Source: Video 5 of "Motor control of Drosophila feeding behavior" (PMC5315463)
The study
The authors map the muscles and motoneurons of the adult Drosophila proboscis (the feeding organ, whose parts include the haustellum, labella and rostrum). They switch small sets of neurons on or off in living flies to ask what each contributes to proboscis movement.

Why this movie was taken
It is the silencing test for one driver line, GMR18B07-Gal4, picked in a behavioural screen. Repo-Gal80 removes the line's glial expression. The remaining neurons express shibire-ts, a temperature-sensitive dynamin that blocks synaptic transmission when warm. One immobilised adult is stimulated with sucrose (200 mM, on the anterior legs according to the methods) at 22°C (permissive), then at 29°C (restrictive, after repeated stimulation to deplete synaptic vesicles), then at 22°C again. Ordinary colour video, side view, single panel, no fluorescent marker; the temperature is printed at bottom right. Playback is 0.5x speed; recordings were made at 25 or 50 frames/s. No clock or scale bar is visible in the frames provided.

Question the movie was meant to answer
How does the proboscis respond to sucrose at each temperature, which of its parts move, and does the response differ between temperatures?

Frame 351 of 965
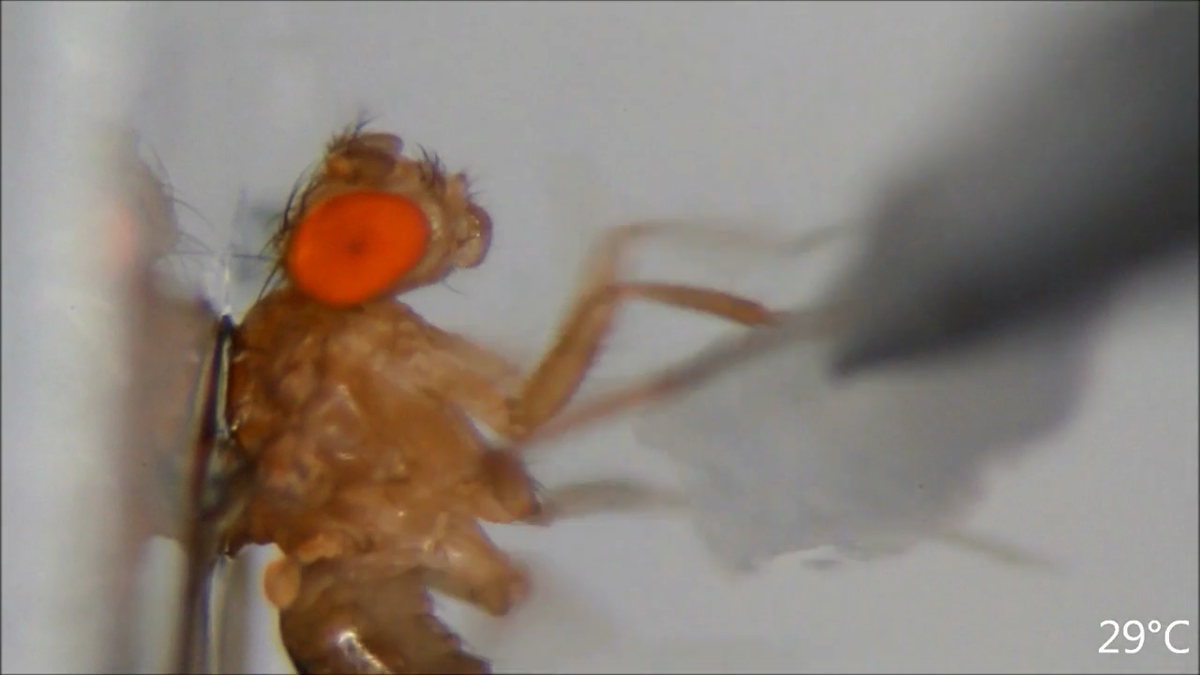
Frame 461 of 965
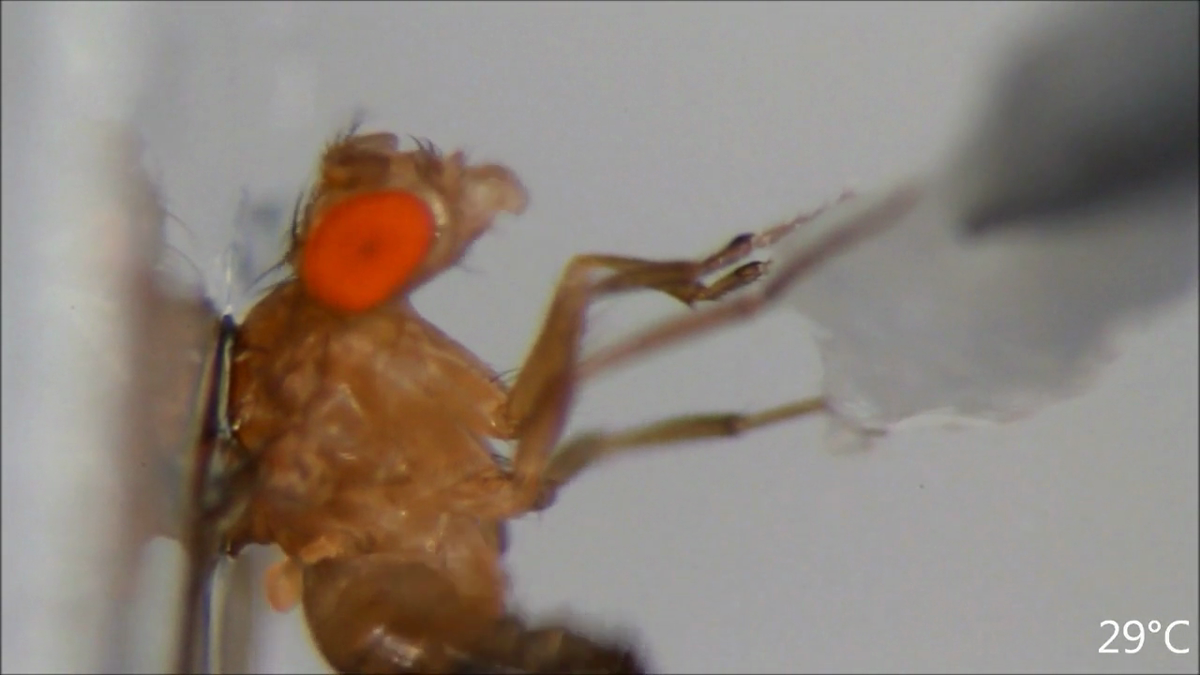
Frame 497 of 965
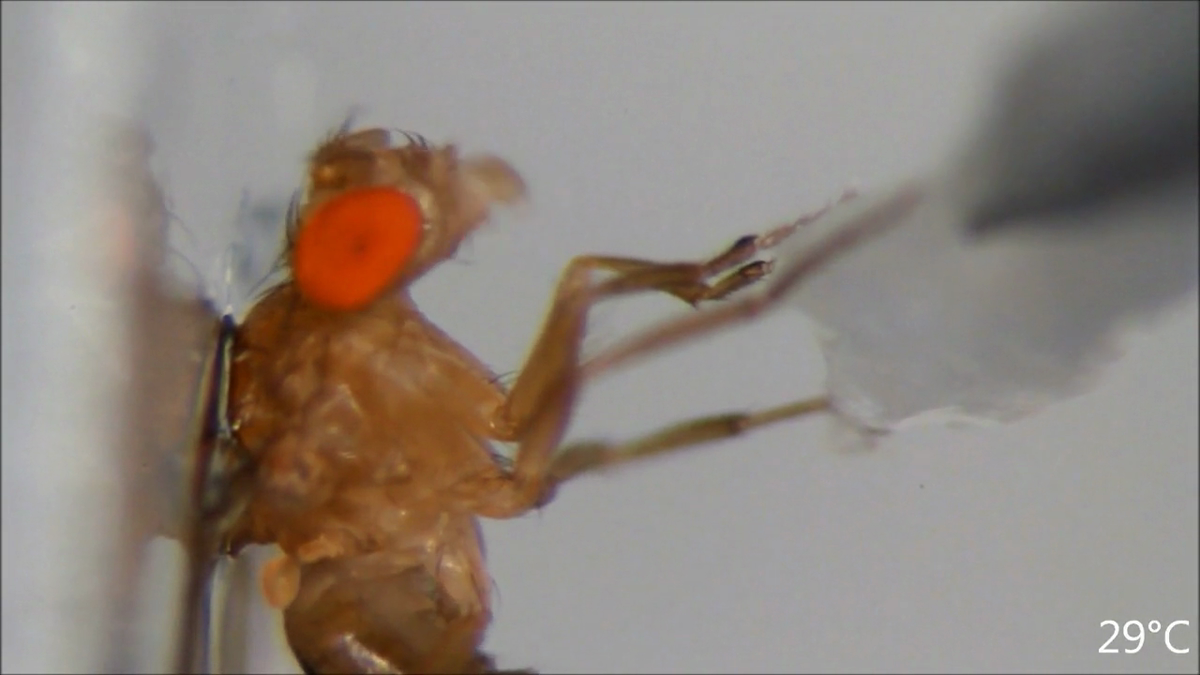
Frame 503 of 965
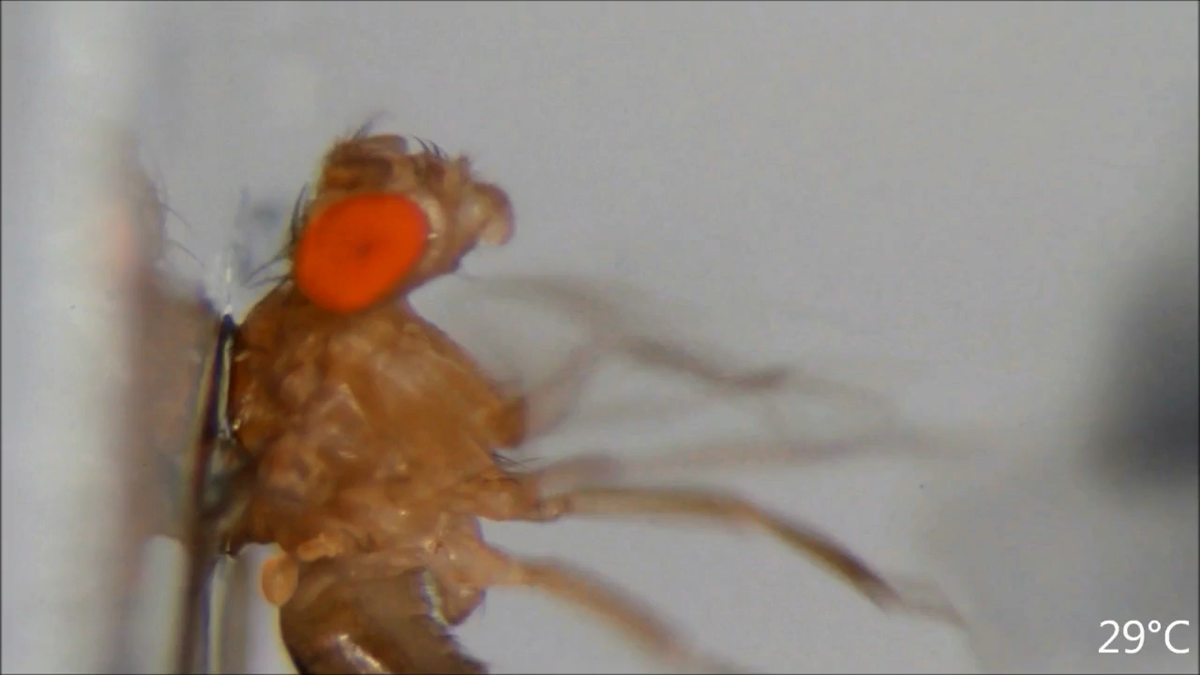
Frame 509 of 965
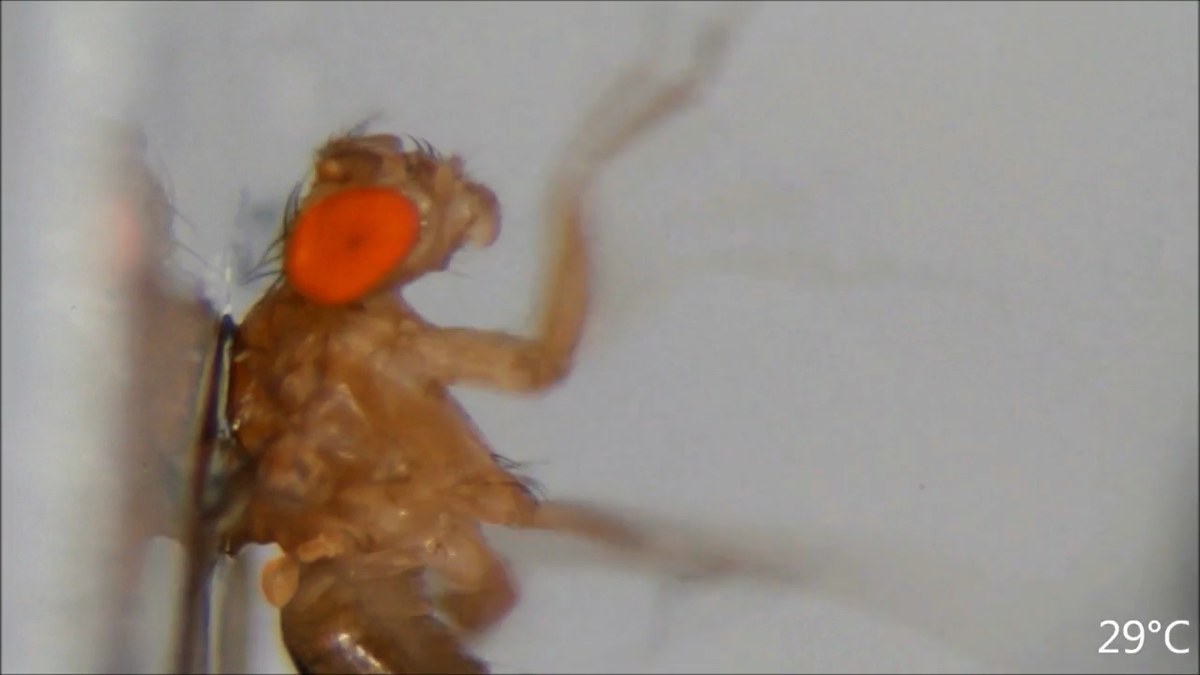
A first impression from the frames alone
The haustellum and labella keep pushing out as a short hooked tip on a rostrum that never swings out. Seen: the mouthparts are closed at 391. A short, down-curved tip projects at 416, 441, 461, 465, 490 and 497 while the palp stays against the face. At 192 and 739-838 (22°C) the rostrum is out, the palp stands clear and the haustellum is straight. The notes count about eight pushes of similar reach while the wick is held. Known: GMR18B07 labels the motoneuron of rostrum protractor muscle 9, among others (cited in the notes). Inference: the feeding command reaches the distal segments but rostrum protraction is lost. The unexplained part is the repetition at fixed amplitude. It could be repeated attempts after missing position feedback or reward, an ordinary central rhythm made visible, or a mechanical limit set by the tucked rostrum.

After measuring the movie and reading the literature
Flies with a blocked proboscis base keep pushing
In one fly filmed while the nerve cells that swing out the base of its feeding tube were blocked, the outer parts still made eight quick, short pushes accompanied by head nods; the published study already shows that the outer parts move alone, and the same fly also pumped repeatedly at the control temperature.

A fly reaching for sugar normally swings out the rostrum, straightens the haustellum and pushes out the labella. This movie blocks output from a neuron set that includes the rostrum-protractor motoneuron. The first reader saw the distal tip pushing repeatedly on a rostrum that stays in.

The controls that would settle the cause (heated flies without the silencer, a line limited to the muscle 9 motoneuron, a blocked rostrum) are not in the movie set and could not be tested. Everything below on repetition rests on one bout of one fly.

The observation holds. The mouth is closed until about frame 399, then the tip pushes out eight times while the wick is held. Measured from the eye, the tip moves from 137 px at rest to 173-180 px, with troughs near 162 px; the same fly reaches 275-296 px at 22°C. The palp stays against the face, whereas at 22°C it stands out on a bare rostrum. The mouth is closed again by 519, not 540. Eight head lunges accompany the eight pushes with a 12.6-frame period, about 0.2 s if duplicate frames are read correctly. They are loosely phased: the zero-lag correlation is only 0.22.

The main result is in print. Figure 5C shows it, apparently from this bout. The supplement scores 15 of 15 flies and no controls. The paper times the first three extensions of silenced flies and concludes that steps start independently.

Repetition as such looks ordinary: the same fly at 22°C, rostrum out, folds its haustellum four times at intervals of 22-26 frames. But rhythm was measurable in only one of three other movies, and the rates disagree. The silenced fly cycles twice as fast as itself at 22°C, an unheated fly of another line bobs every 15 frames, and that line heated bobs slowly and irregularly. An ordinary rhythm with reach limited by the tucked base remains the simplest account, at about 70%, not shown. Missing feedback, heat and longer sugar contact remain open for the rate.

McKellar et al. later silenced the muscle 9 motoneuron with a cleaner line and lost haustellum movement too, perhaps mechanically. They found more motoneurons in GMR18B07 and described head movement toward sugar with glued joints, a near match to the lunges here.

Left as new is only the push interval and the accompanying lunges in one fly. I rate this low: real and clear, but published in its essentials.

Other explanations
1. Altered or missing sensory feedback, or missing reward, driving repeated attempts. For: the cycle is about half as long as in the same fly at 22°C, and the head pitches progressively. Against: the same fly also repeats at 22°C without the sugar present, and a different fly at 22°C bobs every 15 frames (five peaks, first segment of Video 8), so a fast rhythm does not require silencing. The paper says only that it cannot rule out feedback. About 15%.

2. Heat or continued sugar contact sets the rate and the repetition. For: no heated control movie exists in the set, and wick contact differs between the segments. Against: heated controls never lost rostrum lifting (0/10, 0/11, 0/10), so heat cannot explain the posture; the heated 26A01 fly bobs slowly. About 10%, for the rate only.

3. Partial silencing, or co-silenced motoneurons or interneurons, shape the short strokes. For: pale tissue lengthens under the palp, and the line also labels motoneurons 7, 8, 10, 11, 12 and 12V, some stochastically or dimly. Against: the palp does not swing out. About 5% as the main account; a minor contribution is more likely.

4. Apparent pushes produced only by head movement. Against: reach was measured from the eye and exposed tissue changes. Below 1%.

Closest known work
Nearest: PMC5315463 (source; opened). Same: distal steps run when rostrum lifting is blocked. Differs: no push interval and no head movement found in the passages read.

PMC7316511 (McKellar et al. 2020; opened by passages). Same: MN9 silencing stops rostrum movement. Differs: cleaner line and tetanus toxin also abolish haustellum movement, leaving only the labella, possibly for mechanical reasons. Its Video 8 (described in text, not watched) shows head movement toward sucrose with rostrum and haustellum joints glued, close to the head lunges here. It lists extra motoneurons in GMR18B07.

PMC9887136 (opened by passages): feeding described as rhythmic sips; cites Itskov et al. 2014 (PMC4143931, not opened). No sip frequency verified.

PMC9882754 and PMC11616994 (search results only, not opened): mechanosensory control of probing and of swallowing.

Left as new: only the interval of the pushes and the accompanying head lunges in one silenced fly, a small descriptive addition.

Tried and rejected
First eye threshold was too strict and lost the eye; replaced. First tip measure was contaminated by the foreleg; replaced by an eye-centred distance with the leg masked; contamination remains before frame 375. Viewing 22°C every 8 frames could alias a 12-frame rhythm, so it was rechecked more finely and the 22-26 frame cycle held. Automatic eye-x peaks at 22°C (mean 14.9 frames) disagree with that cycle; forelegs cross the eye there, so I relied on the finer views, but the disagreement is reported. Tight head-tip locking was rejected: zero-lag correlation 0.22. The second 22°C segment of Video 8 gives inconsistent periods (11 to 36 frames) and unclear playback timing and was not used. Video 13 tracking was stepwise because of variable playback and gave no rhythm.

